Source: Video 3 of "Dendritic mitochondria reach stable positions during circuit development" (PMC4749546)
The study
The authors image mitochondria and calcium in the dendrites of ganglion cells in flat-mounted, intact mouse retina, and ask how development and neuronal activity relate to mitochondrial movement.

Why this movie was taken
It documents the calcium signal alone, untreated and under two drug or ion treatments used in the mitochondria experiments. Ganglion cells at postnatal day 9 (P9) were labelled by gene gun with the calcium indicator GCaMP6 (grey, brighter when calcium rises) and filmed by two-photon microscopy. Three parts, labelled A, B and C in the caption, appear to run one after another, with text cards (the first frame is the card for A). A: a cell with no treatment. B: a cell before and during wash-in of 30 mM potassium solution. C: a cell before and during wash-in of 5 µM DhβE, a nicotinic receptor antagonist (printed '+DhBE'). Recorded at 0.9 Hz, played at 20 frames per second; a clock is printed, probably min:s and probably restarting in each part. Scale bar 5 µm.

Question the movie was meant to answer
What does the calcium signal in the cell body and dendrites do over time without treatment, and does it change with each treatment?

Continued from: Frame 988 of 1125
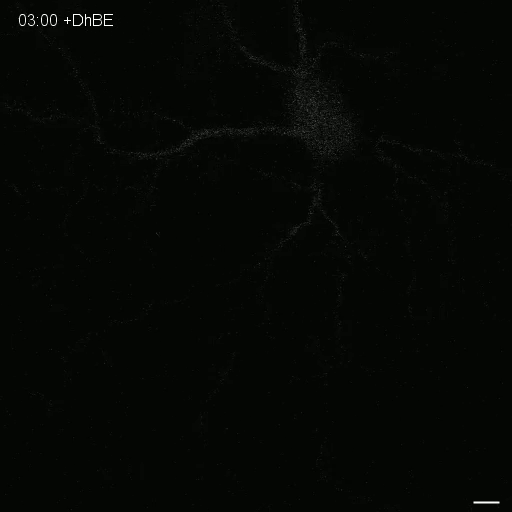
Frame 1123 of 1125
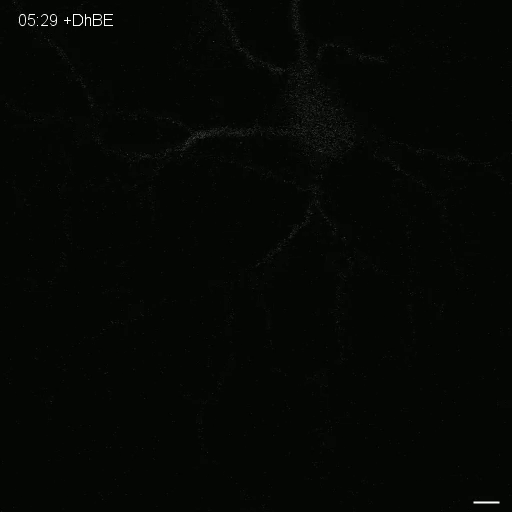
The ganglion cell ends the movie at low, steady calcium under DhβE, with no arbor-wide burst from 3:00 to 5:29. Since the label came on it has been silent for about four and a half minutes; at its own 42 s interval some six bursts would have been expected, and more at the rate of the part A cell, so chance is a poor explanation. Blocking nicotinic receptors probably removes the acetylcholine drive that opens voltage-gated channels across the arbor. In other work DhβE stops the depolarizations of starburst cells at P3–P7, whereas at P8–P14 glutamate blockers do so (PMC7759856). This P9 cell still behaves as if its drive needs nicotinic receptors, and glutamatergic waves do not take over within these minutes.

The soma dims slightly while some fine branches beside and below it become easier to see, so slow focal drift is likelier than a calcium change.

The cells thus show three states: brief recurring bursts untreated, a prolonged load under potassium, and quiet under DhβE. With two pre-drug bursts in one cell and no washout, rundown of the cell or retina is not excluded, so nicotinic dependence is well supported but not proven.

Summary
P9 ganglion cells collect synaptic input on their dendrites. Strong depolarization probably opens voltage-gated channels across the arbor, then pumps and exchangers clear the calcium. In part A, GCaMP6 in the untreated cell rose across all visible dendrites in ten large bursts (0:07, 0:25, 0:36, 1:38, 1:54, 2:47, 3:03, 3:38, 4:11, 4:58) and at least two weaker ones (2:00, 3:16–3:18). Early bursts came in groups 10–20 s apart that tended to weaken, with pauses of 33–62 s. Each decayed within about 7 s, with no lasting build-up.

In part B, the cell fired three small bursts (0:06, 0:31, 0:57), then was quiet. From about 2:15 dendritic calcium climbed as potassium arrived, passed all spontaneous bursts by 2:37, peaked at 2:46–2:50, sagged by about 3:46 and was still well above rest at 5:30. This fits sustained depolarization with partial channel inactivation; a focal shift at 3:46–3:50 clouds the later course.

In part C, the cell burst at 0:03 and 0:45. After DhβE was labelled on at about 0:56, no burst appeared through 5:29, as expected if acetylcholine from starburst cells had been driving it.

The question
Largely answered for the dendrites of these single cells. Untreated dendrites show brief, recurring, arbor-wide transients (frames 83–349); their origin in retinal waves is likely but unproven. High potassium replaces brief transients (frames 457, 479, 503) with a prolonged elevation (frames 577–748), the clearest treatment effect. Under DhβE no transient was seen for four and a half minutes (frames 877–1123), against two in the minute beforehand (frames 829, 867). That supports nicotinic dependence, though one cell without washout cannot exclude rundown. The soma, in A and C, rises with the dendrites and falls more slowly, but focus affects its brightness, so the cell body is answered less well.

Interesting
1. Bursts cluster and often weaken within a group: 0:07–0:36, 1:38–2:12 and 2:47–3:18, whereas 4:11 and 4:58 were single. This could mean several bursts per wave, with depression of transmitter release or receptors, or repetitive firing by the cell. Confidence is good for the grouping, low for its cause. Population imaging with each transmitter blocked separately, plus recording from the cell, would separate these.

2. Calcium under potassium sags but settles several times above rest. Inactivating and slowly inactivating calcium channels together could give this shape. Confidence is good for the sag and the plateau. It is low for the late climb, which is strong only in thick upper dendrites and probably mostly focal. A calcium-insensitive co-label would correct for focus; channel blockers and washout would test mechanism.

3. Fine branches dim before thick dendrites, and the soma lags both (4:11–4:16 in A, 0:03–0:07 in C). Membrane area per volume could set how long each compartment stays loaded. Confidence is fairly good for the soma's lag and moderate for the branches, since the slow scan also shifts their timing. Faster ratiometric imaging, comparing decay with dendrite diameter, would test this.

